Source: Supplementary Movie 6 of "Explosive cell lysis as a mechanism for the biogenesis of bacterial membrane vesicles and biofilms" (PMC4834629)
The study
The authors use live-cell and super-resolution microscopy, with mutants, to ask how extracellular DNA, cytosolic proteins and membrane vesicles come to be outside the cells in biofilms of this rod-shaped bacterium.

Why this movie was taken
Earlier work showed that extracellular DNA is needed early in the formation of biofilms on surfaces submerged in liquid medium, so the authors filmed this stage directly. The strain is wild-type PAO1 in Mueller Hinton broth in a chamber slide, kept static at 37 °C; filming began after 1 h of static culture, with a 100x objective. Left panel: phase contrast. Right panel: TOTO-1 fluorescence (green), a DNA stain that does not enter intact cells and is used to report extracellular DNA. The clock is at top right; it appears to read h:mm:ss, running 0:00:00 to 1:39:00 over 100 frames, about 1 min apart. Scale bar 5 µm.

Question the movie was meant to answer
What do individual cells do in the first stages of biofilm formation at the surface, and does extracellular DNA appear, and if so when, where and in connection with which cells?

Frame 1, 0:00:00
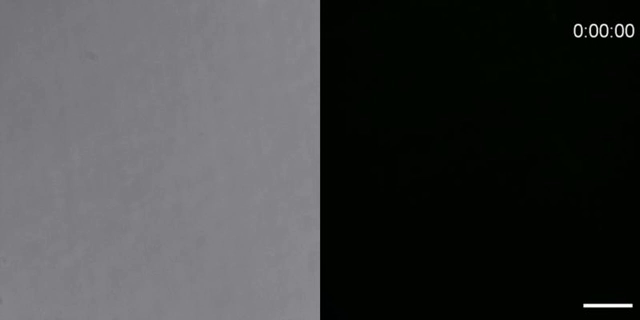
Pseudomonas aeruginosa PAO1 is a rod-shaped bacterium that swims with a polar flagellum and pulls itself over surfaces with type IV pili. In other work, swimming cells first touch a surface reversibly, often by one pole, then either leave or settle lengthwise, crawl, divide and build microcolonies. The matrix that holds these cells together includes polysaccharides, proteins and extracellular DNA, a long, negatively charged polymer that can bridge cells and anchor them to the surface. A chromosome is normally sealed behind two membranes and a peptidoglycan wall, so DNA outside a cell implies that it was exported, carried out in vesicles, or spilled when the envelope broke. TOTO-1 can help separate these routes: it should stay dark around intact cells and light up on DNA that is free or inside a cell whose envelope has failed. The timing, place and shape of the first signal, matched to cells in phase contrast, will therefore matter.

At this moment the surface is essentially uncolonised. No rod-shaped cell is resolved in the focal plane, and TOTO-1 reports no detectable extracellular DNA. Bacteria are probably still suspended in the broth above, out of focus, so any DNA that appears later will have been deposited during filming.

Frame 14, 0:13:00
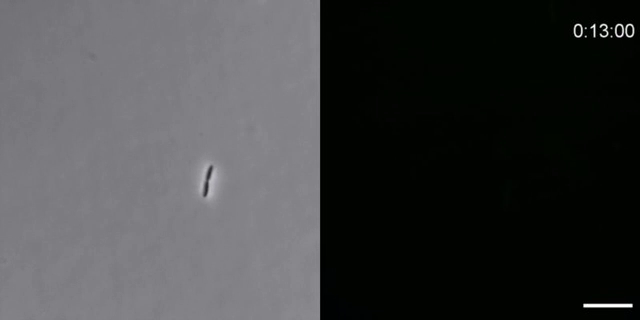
The first coloniser goes from a one-pole attachment to lying lengthwise on the surface, after one false start. A blurred body hovers nearby at 3 min, and by 4 min the cell holds on by one pole, its other half bright and blurred as expected of a rod tilted into the broth. At 5 min it lies almost flat, but the free half lifts again from 6 to 9 min and swings through tens of degrees, while the attached pole stays within about half a micrometre. By 11 min its whole length, about 3.5 µm, lies in focus. Pili, the flagellum or surface adhesins could hold the pole, but none is visible here. Lying flat gives the envelope more contact area and probably makes detachment harder.

The cell is also dividing: a waist at mid-cell is already suggested at 5 min and is clear by 13 min. Since it was long and narrowed so soon after contact, it probably began this cycle before landing. Other cells come near the surface from 6 to 9 min but do not stay.

TOTO-1 gives no more than a barely detectable trace on the founder, which could be autofluorescence or weak surface binding, so attachment here occurs without evident extracellular DNA.

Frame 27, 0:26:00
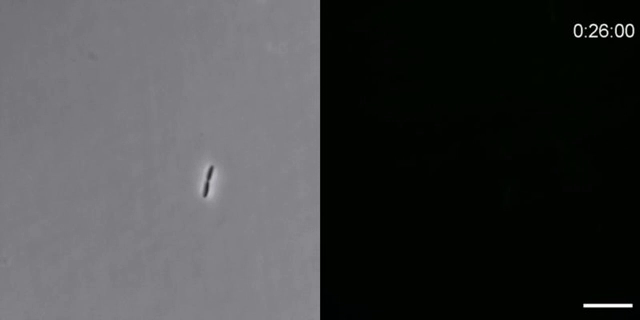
The founder is holding its place while division stalls or proceeds slowly. Over 13 min its two halves stay joined and aligned, and the mid-cell constriction deepens only slightly, to a thin pale gap by about 17 min, then no further. Its length barely changes, although PAO1 in rich broth at 37 °C usually grows enough in this time to lengthen visibly. It may be spending this period finishing the septum, adjusting to the surface, or growing slowly under repeated illumination; these frames cannot separate the options. The lack of crawling suggests firm adhesion along the body or little pilus retraction.

Recruitment remains tentative. A small, dark object about 7 µm from the founder appears by 14 min, hardly moves, then fades by about 22 min. It could be a cell held end-on by one pole that later leaves, or debris. Two swimmers cross above the surface at 25 min.

TOTO-1 shows only a faint, steady trace on the founder, so its envelope is probably intact. Two weak specks appear far from it for one frame at 23 min, with no focused cell beneath them. They are probably drifting dead cells or DNA-bearing debris from elsewhere, so the broth may not be wholly free of exposed DNA.

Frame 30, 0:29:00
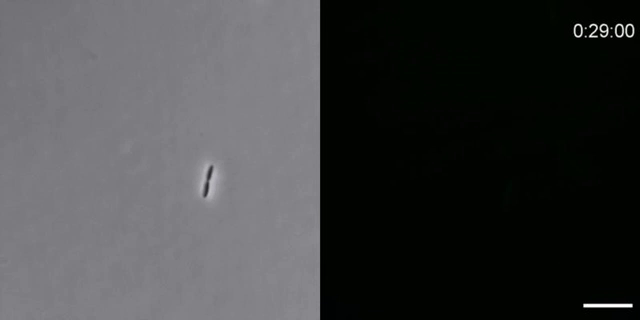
The founder does not visibly change over these 3 min. It stays flat and in place, and its two halves remain joined in line, with no measurable lengthening or deepening of the mid-cell constriction. It has now been constricted for at least 16 min, so the two daughters are probably held together by unfinished septal wall or outer membrane. Phase contrast cannot show whether their cytoplasms are already separate. Both halves stay equally dark and sharply outlined, which argues that neither has lost its contents.

No second cell settles nearby. A faint, pale, out-of-focus spot several micrometres away at 29 min could be a bacterium passing above the surface, but a single weak appearance does not establish that.

TOTO-1 keeps the same barely detectable trace on the founder, with no rise, so there is still no sign of envelope failure or DNA release.

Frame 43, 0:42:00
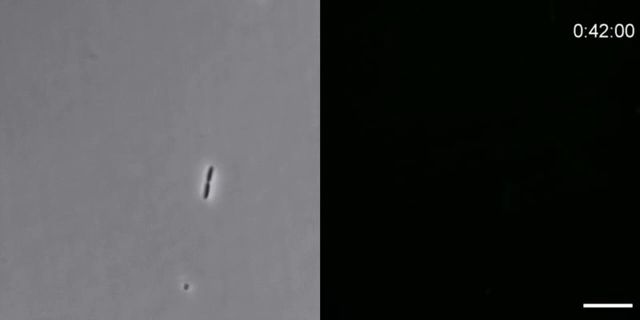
A second cell attempts colonisation by the reversible, one-pole route, then leaves. From 31 to 36 min one end stays fixed about 9 µm from the founder as a dark, focused point. The blurred body appears on different sides of that point, so the cell is probably tethered at a pole and swivelling in the broth, driven by its flagellum or by Brownian motion. By 37 min it has gone, so the tether never became lengthwise adhesion. Blurred bodies near one founder pole at 36 min are probably swimmers; they do not stay. From 39 min a compact dark object holds a new spot about 11 µm away, possibly another cell standing end-on, though debris is possible.

The founder stays fixed, about the same length and still constricted after at least 29 min. This strengthens the case for slow or arrested growth over ordinary septum completion.

TOTO-1 stays at its faint, steady level on the founder and shows nothing distinct at the swivelling cell. The compact object arrives with a similarly faint spot, too weak to distinguish autofluorescence from a little bound dye. This tethering and release therefore occur without evident extracellular DNA.

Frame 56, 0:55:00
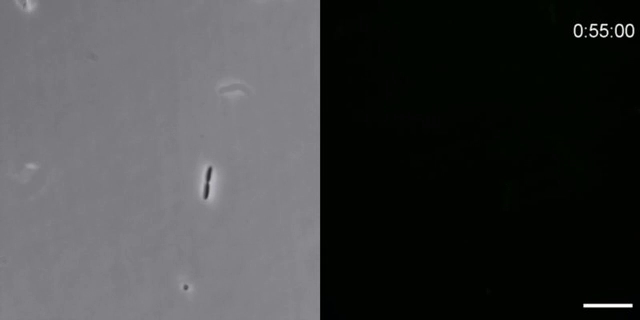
Swimming cells are visiting the surface more often, but none is yet seen to commit to it. Blurred, bright bodies of bacterial size hover just above the focal plane at 43–44, 51 and 54–55 min, with empty surface seen between these visits. At 55 min three are present at once, the nearest clear body about 10 µm from the founder, which may reflect growth of the suspended population or simply chance. Their failure to stay suggests that contact alone is not enough. Lasting attachment probably needs a pole or pilus to grip first.

The founder holds its place and is only about 4% longer than at 13 min. It remains constricted after at least 42 min, which supports very slow or stalled division. The compact object has held its spot for about 15 min without tilting or showing a rod-shaped body, making debris somewhat more likely than a cell standing on end.

TOTO-1 shows no jump at the founder, whose faint trace is only slightly stronger than before. Separate weak specks flash up about 5 µm away at 47 min and about 12 µm away at 48 min, each for one frame and with no focused cell beneath. They are probably drifting debris or DNA from elsewhere, because the founder shows no sign of breaking.

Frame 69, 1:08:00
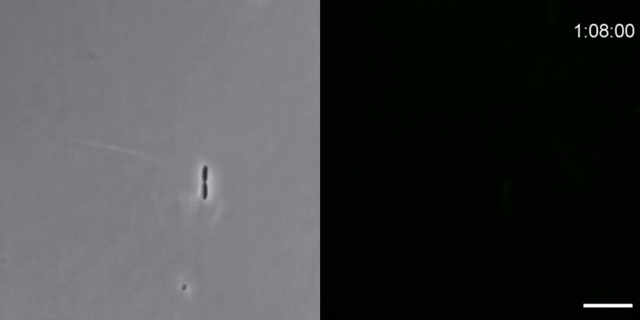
The founder's division still makes no visible progress, even though the cell shifts on the surface. Its mid-cell gap is no deeper at 68 min than half an hour earlier, and its length, just under 4 µm, barely changes. Between about 59 and 66 min the rod turns by roughly 7°, mostly through movement of one half while the other stays put. That suggests stronger adhesion at one end, apparently the pole that first gripped the surface, and some loosening at the other.

Visitors now make firmer contact. At 56 min a sharp, dark rod lies flat in a far corner of the field; it moves to the field's edge and is gone by 59 min. In the same frame another cell touches down by one dark pole about 4 µm from the founder. A bright, defocused body sits beside the founder's pole a minute later and is gone by 58 min, so proximity to the founder does not ensure recruitment. The thin streak at 68 min is probably a swimmer crossing during exposure.

TOTO-1 on the founder remains faint, creeping up slightly after 64 min. The rod that visits at 56–58 min carries a weaker trace of the same kind, so autofluorescence or weak dye binding is likelier than lysis. A faint distant spot at 66 min does not persist.

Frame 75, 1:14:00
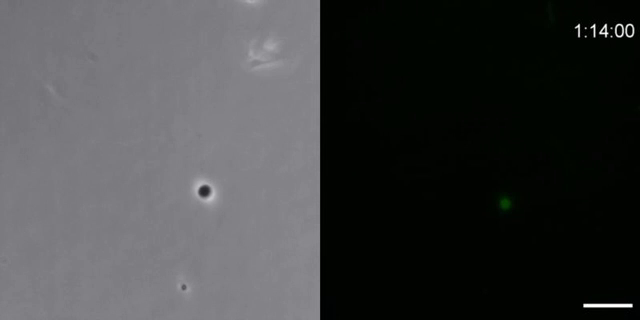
The founder has lost its rod shape and is in an early stage of envelope failure. Within one frame, between 1:10 and about 1:11, it collapses from a constricted rod into a single phase-dark sphere about 1.2 µm wide, centred over one half. A Gram-negative cell keeps its rod shape through its peptidoglycan, so this speed suggests sudden wall breakdown, probably enzymatic. A phage-type endolysin is one candidate; in P. aeruginosa biofilms the pyocin-cluster enzyme Lys is linked to just such rounding [PMC8131026]. Light damage is another. The sphere's surface area roughly matches that of the whole rod, so the halves probably still shared one envelope and cytoplasm, as expected if division had stalled, although loss of one half between frames is possible.

TOTO-1 increases with the rounding, roughly doubles by 1:12 and then climbs more slowly to 1:14, when the total is about six times that of the intact rod. Rounding alone would not raise the total that much. The signal stays confined to the sphere, so dye is probably seeping through a leaky membrane and binding retained DNA. Extracellular DNA is not yet evident.

Another rod touches down about 17 µm away at 1:12, lies flat at 1:13 and has left that spot by 1:14.

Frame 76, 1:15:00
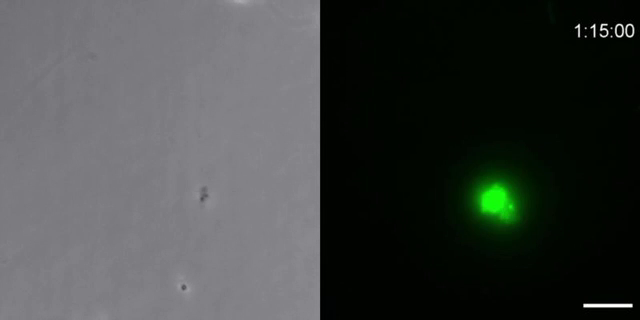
The founder bursts, and a large deposit of extracellular DNA appears at the surface for the first time. Within one frame interval, the phase-dark sphere is replaced by a few small dark granules. Loss of that dense body means most of its cytoplasm, including soluble protein, has escaped. After about 4 min as a sphere, the membrane probably ruptured under osmotic pressure once the weakened wall no longer supported it. An endolysin remains a candidate, but light damage is not excluded.

TOTO-1 jumps from a dim disc just over 1 µm wide to an intense, irregular cloud about 4 µm across, with a dimmer side lobe and a bright speck. Unpacked chromosome newly exposed to dye would explain this; saturation prevents estimating how much DNA is present. The brightest part lies about 1 µm to one side of the stained sphere, which suggests expulsion through a local breach. The granules are probably envelope fragments; vesicles cannot be resolved here.

The compact object nearby keeps its place and shows no rise in its faint TOTO-1 signal, so the release comes from this one cell.

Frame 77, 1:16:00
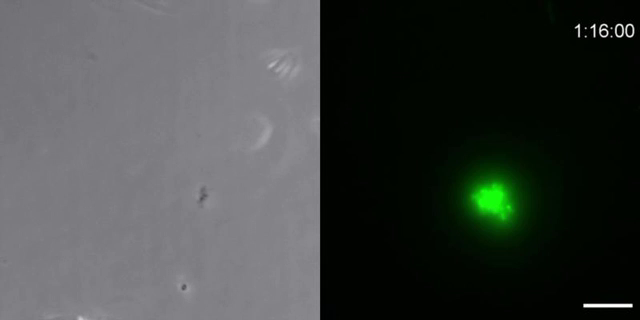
The burst founder's DNA is staying on the surface and loosening only slightly, so most of its release was over within the previous minute. TOTO-1 still marks a cloud about 4 µm across, but its bright core has widened by roughly half a micrometre. Its smooth margin is now lumpy with short projections, and the dim side lobe has condensed into brighter knots beside the unmoved speck. Loops of unpacking chromosome, still tangled or bound to proteins and wall fragments, could produce this. PAO1's 6.3-Mb chromosome is about 2 mm long when stretched, so the cloud is still strongly folded. Because it neither drifts nor disperses, it is probably tethered to the surface or to the envelope granules, which remain in place.

Blurred bodies, probably swimmers, now appear about 9 and 16 µm away. The arc and parallel streaks suggest cells turning or wobbling during exposure. None touches the DNA, so this single frame does not show attraction or capture.

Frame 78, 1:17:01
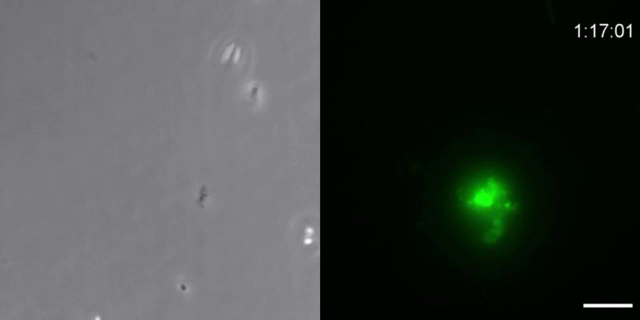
The founder's DNA is still unpacking and spreading, although the cell itself emptied between 1:14 and 1:15. TOTO-1 now resolves a dense core about 2 µm wide, a dimmer arm on one side and a pale, knotted lobe reaching almost 5 µm from the core on the other. The whole deposit spans about 7 µm, up from 4. Chromosome loops are probably slipping free of bound proteins and being pulled out by diffusion and weak flow. Thinner DNA would give less signal per area, though bleaching or loss of material could also dim it. The spread is uneven: the bright speck barely moves while the lobe extends, which suggests local anchoring to the surface or envelope remnants. The phase-dark granules persist with little change.

Several blurred bodies, probably swimmers, hover about 12–15 µm away. One shows a dark, focused part and may be touching down by a pole, but none has reached the visible DNA.

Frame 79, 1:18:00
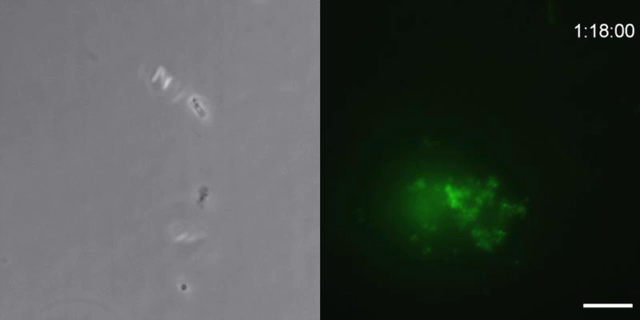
The founder's DNA is now opening into a loose network, and part of it is probably lifting into the broth. TOTO-1 no longer shows the dense core. Instead, in-focus knots and short strands are spread over about 11 µm, up from 7, with small outlying clumps. A smooth haze about 6 µm from the former core, on the side away from the envelope granules, is probably DNA above the focal plane. The compact mass may have been pulled apart by diffusion, flow or nearby swimmers; fainter signal alone does not prove loss, because display contrast may have changed. The knots near the granules and the lower lobe stay close to their earlier positions, so the tethering I proposed probably holds only part of the DNA.

One rod is now sharply focused about 9 µm from the granules, perhaps landing. A blurred swimmer also overlaps the lobe, the first visitor to do so, but it could be passing above, so capture is not shown.

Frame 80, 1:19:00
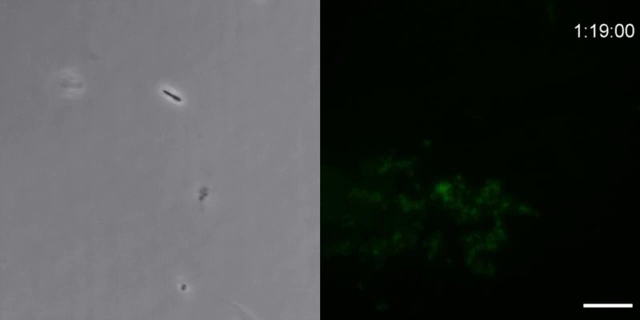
The founder's DNA now carpets a much larger area, as a sparse web rather than a cloud. TOTO-1 marks knots and short strands from around the envelope granules to the field's edge, about 20 µm across, up from 11. The spread is one-sided, which points to weak flow or swimmer stirring pulling tethered chromosome more than diffusion alone. The brightest knot and the lower lobe shift by only about 1 µm, so much of the DNA remains anchored. Where the haze lay, the dye now shows focused clumps, so some lifted DNA has probably settled back on the surface, though some may have drifted away. The dimmer signal fits thinning, bleaching or loss.

The swimmer overlapping the lobe has gone, so it was not captured. A sharp, dark rod now lies flat about 5 µm from the nearest visible DNA, without bright staining and thus probably intact. It may be the rod from 1:18 after moving nearly 3 µm, or a new arrival.

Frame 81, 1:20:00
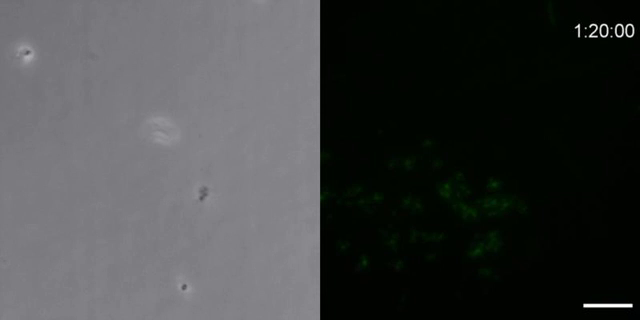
The founder's DNA has largely stopped spreading across the visible surface and is breaking up, as TOTO-1 shows it, into separate knots. The web still spans about 20 µm, though it reaches the field's edge and could extend further. The knot near the envelope granules and a small outlying clump hold their places to within about half a micrometre, so these sites are probably stuck to the glass. Clumps farther out appear shifted by 1–2 µm or reshaped, as expected of DNA held at some points and free between them. Strands linking the knots have faded, along with the remaining haze. They may have been pulled too thin to detect, bleached or drifted off; nuclease cutting is possible but untested.

The flat rod has left its spot, so lengthwise contact was again reversible. A blurred body about 4 µm away could be that cell lifting off or another swimmer. A dark, haloed point elsewhere is probably a cell touching down by one pole. Neither overlaps visible DNA, so recruitment is still not shown.

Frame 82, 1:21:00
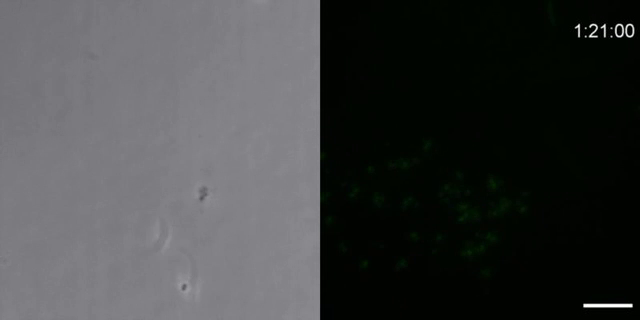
The founder's DNA holds its ground while continuing to thin, which supports anchoring at many separate points. TOTO-1 still marks a web about 20 µm across, and the outlying knots keep nearly the same places. The larger clusters around the granules and in the lower lobe have dimmed and split into smaller dots. Chromosome between anchors is probably still loosening or being lost, although bleaching or a slight focus change could contribute to the dimming.

The cell that seemed to touch down by one pole has gone within a minute, so that contact was also reversible. The blurred body seen near the web at 1:20 has left its place too. A curved, blurred body, probably a swimmer, now overlies the web about 6 µm from the granules, and a second arc lies beside the compact object. These could be cells turning during exposure. The first overlaps DNA only in projection and is out of focus, so one frame cannot distinguish passing above from being snagged. No intact cell has yet settled in the DNA.

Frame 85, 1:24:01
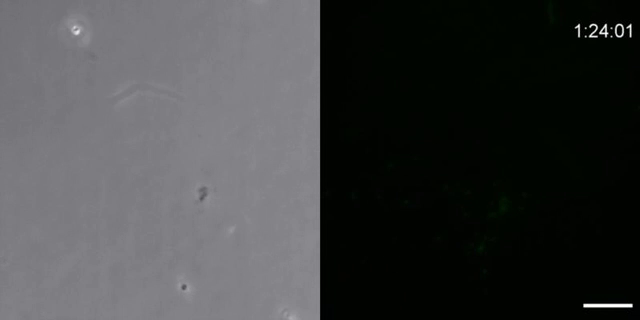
The founder's DNA is disappearing from view within minutes of release. TOTO-1 signal from the web falls by about half each minute: the far knots weaken by 1:22, few remain clear at 1:23, and by 1:24 the main remnants are a soft patch lying on the envelope granules and a weaker one in the lower lobe, with fainter dots elsewhere. Both lie close to earlier clusters, so these are probably the best-anchored or least-unpacked parts of the chromosome, and the first may be DNA trapped in the remains of the envelope. Further thinning, drift into the broth, nuclease digestion or bleaching could each explain the fading. Bleaching would leave DNA behind unseen, so anchoring at many points, which I favoured at 1:21, is now harder to judge.

Swimmers remain active. Long streaks at 1:22 are probably cells crossing during exposure, and the bent one at 1:24 suggests a cell turning. A bright, defocused body, probably one cell held above the surface, shifts about 6 µm by 1:23, then only about 1 µm. It lies far from the main remnants, and no cell settles in them.

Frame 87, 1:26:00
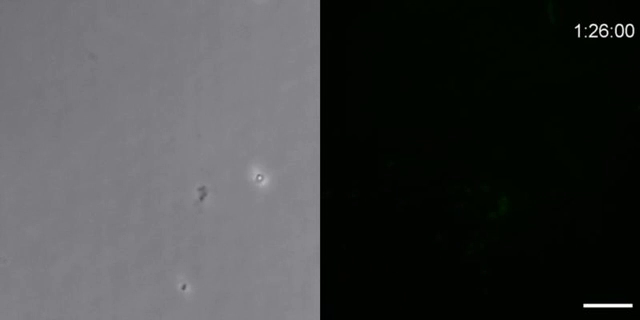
The best-anchored part of the founder's DNA outlasts the rest. TOTO-1 still marks the patch on the envelope granules, with almost the same place, outline and brightness as at 1:24, while the lower-lobe remnant has lost about two-thirds of its signal. Since neighbouring deposits are fading unequally under the same illumination, bleaching alone is a weaker explanation. The persistent patch may be more folded or bound to protein or wall fragments, with the looser DNA drifting away or being cut.

Another cell is probably holding on by one pole. By 1:25 a bright, slanted, out-of-focus body sits about 6 µm from the granules, and at 1:26 a compact, haloed ring occupies nearly the same spot, as expected of a tethered rod swinging upright. It lies on the side away from most of the visible DNA, so recruitment by DNA is not shown. The cell held above the surface at 1:24 stays until 1:25, then has gone, another reversible visit.

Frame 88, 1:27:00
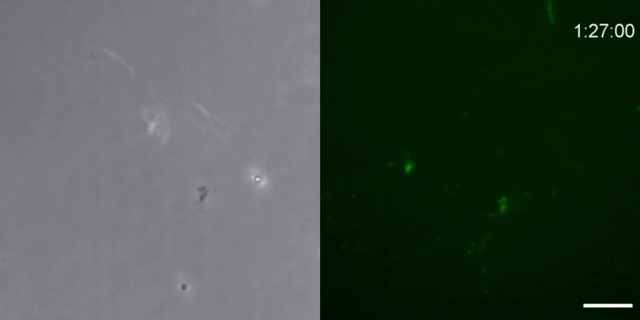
The founder's DNA is still on the surface: TOTO-1 again shows the patch on the envelope granules, knots in the lower lobe and scattered dots, mostly near their earlier sites. Because the empty background rises too, much of this brightening probably comes from a change in exposure or display scaling rather than fresh release. It does show that the dim web of 1:24–1:26 had not wholly gone, which supports anchoring at many points, although the lobe is still losing ground relative to the patch.

One compact clump, about 11 µm from the granules, is new. It outshines the patch, yet was undetectable at 1:26 when the patch was visible, so scaling alone cannot explain it. With no lysing cell or sphere there in phase contrast, it is probably DNA drifting in or settling, though a dye-permeable cell passing between the two exposures is possible. It need not be the founder's: similar sourceless specks flashed up before the founder burst.

The haloed cell keeps its place, consistent with tethering by one pole, and shows no bright TOTO-1 signal. Other blurred bodies and streaks, probably swimmers, lie away from the main remnants, so capture is still not shown.

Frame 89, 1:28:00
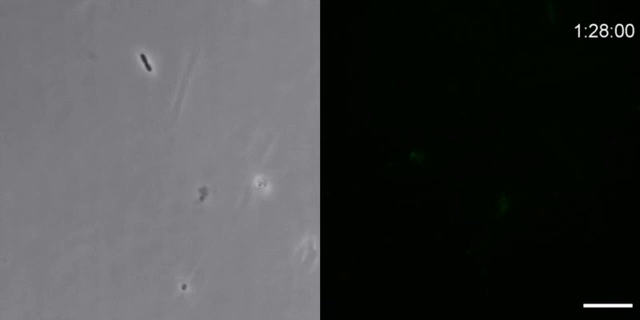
The founder's DNA stays fixed at its best-anchored point, while the newly arrived clump proves only loosely held. TOTO-1 still marks the patch on the envelope granules in the same place. The clump about 11 µm away has shifted by a little over 1 µm, spread into two faint parts and lost most of its brightness advantage over the patch. Its persistence without a matching cell in phase contrast supports drifting DNA over a passing dye-permeable cell. Because the empty background also drops, the general dimming is probably mostly a reversal of the exposure or scaling change at 1:27, so loss of DNA cannot be inferred.

A rod about 2 µm long now lies flat and sharply focused about 15 µm from the granules. It shows no more than the barely detectable trace seen on other focused rods, so it is probably intact, and it settled about 8 µm from the clump, which does not support recruitment by visible DNA. The haloed cell remains within about 0.7 µm of its site but looks more blurred, consistent with wobbling on a polar tether. Streaks elsewhere are probably swimmers.

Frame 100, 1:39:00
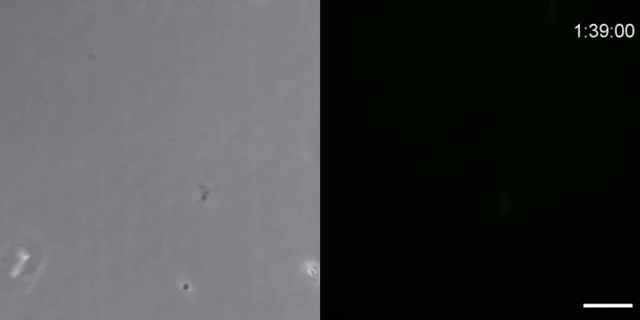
The best-anchored DNA persists to the end of filming, about 24 min after the burst, while cells keep trying the surface without settling. TOTO-1 still marks a dim patch on the founder's envelope granules, only slightly weaker than at 1:28, but the clump that arrived at 1:27 is undetectable by 1:30, as expected of loosely held DNA. The granules look paler and rearranged by 1:39, perhaps through slow breakup of envelope remnants or a focus shift.

The haloed cell behaves as a tethered bacterium: after holding its site for at least 12 min, it tips down as a short, sharp rod at 1:37, then has gone by 1:38. The flat rod of 1:28 leaves by 1:29. Another lies about 6 µm from the granules at 1:31, swings by about 10° by 1:32 and is gone by 1:33. At 1:37 a fan-shaped blur with a focused tip suggests a cell swinging about one pole.

No other cell rounds or bursts, so all clearly sourced DNA came from the founder. Recruitment by that DNA remains undemonstrated.

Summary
A chromosome normally stays sealed inside the envelope, so DNA can coat a surface only if cells export it, shed it or break. Here one cell broke. It attached by a pole at 0:03–0:04, lay almost flat at 0:05, lifted again, settled by 0:11 and was clearly constricted by 0:13. It then lengthened by only about 7% in nearly an hour, without further constriction. Swimmers visited, tethered or briefly lay down, and left.

Between 1:10 and about 1:11 the founder collapsed into a sphere, and its TOTO-1 signal climbed to about six times that of the intact rod by 1:14, implying failure of its wall and slow leakage through its membrane. By 1:15 it had burst, leaving granules. Its DNA formed a 4 µm cloud, offset by about 1 µm from the stained sphere, then a web about 20 µm across by 1:19, before fading by about half each minute.

A weak patch remained at 1:39. The two panels are offset by about 2.4 µm and differ slightly in scale; once this is allowed for, the patch lies on the envelope remnants.

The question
The movie answers this partly. It clearly shows that extracellular DNA can appear early through sudden lysis of one attached cell: the constricted rod at 0:55, the stained sphere at 1:14, the burst at 1:15 and the spreading DNA at 1:17–1:19. The burst followed the founder's attachment by over an hour, so this cell did not need its own released DNA to attach. Small TOTO-1 specks without a visible source flashed up at 0:23, 0:47–0:48 and 1:06, and a clump at 1:27, so some exposed DNA probably drifts in from elsewhere.

The movie does not show that released DNA recruits cells; visitors left, and no microcolony formed by 1:39. In later work over hours, every cell cluster in submerged biofilms formed where DNA had been released [PMC8131026], so this film may simply end too soon. One lysis cannot establish frequency, an enzymatic cause or freedom from light damage. A companion film of strain PAK shows rods rounding and bursting without dye or fluorescence light, so light is not required in general. Protein escape is inferred, and vesicles are not resolved.

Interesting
The founder remained constricted, with little growth, for nearly an hour before lysis. Stress may have blocked division and triggered a lytic programme, or illumination may have harmed it. Confidence in the stall is high, in its cause low. Test with lower light doses, an SOS reporter and endolysin mutants, including pyocin-cluster *lys*, the endolysin linked to such lysis [PMC8131026].

The sphere survived about 4 min while TOTO-1 already stained it weakly. In companion films of PAK, round cells excluded TOTO-1 or EthHD-2 until they burst, so leakage before rupture may be specific to this cell or its conditions. The outer membrane may bear the load after wall loss. Confidence in the sequence is fairly high, in the mechanism low to moderate. Test with sub-second imaging, periplasmic and cytoplasmic fluorescent proteins, a wall label and osmotic protection.

DNA spread one-sidedly, while one patch on the envelope remnants kept nearly constant brightness as the rest faded. Flow or swimmers may pull loose loops while wall fragments or bound proteins hold others. Confidence is moderate for anchoring, low for the force. Test with membrane dye, DNase or protease, controlled flow and non-flagellated cells.

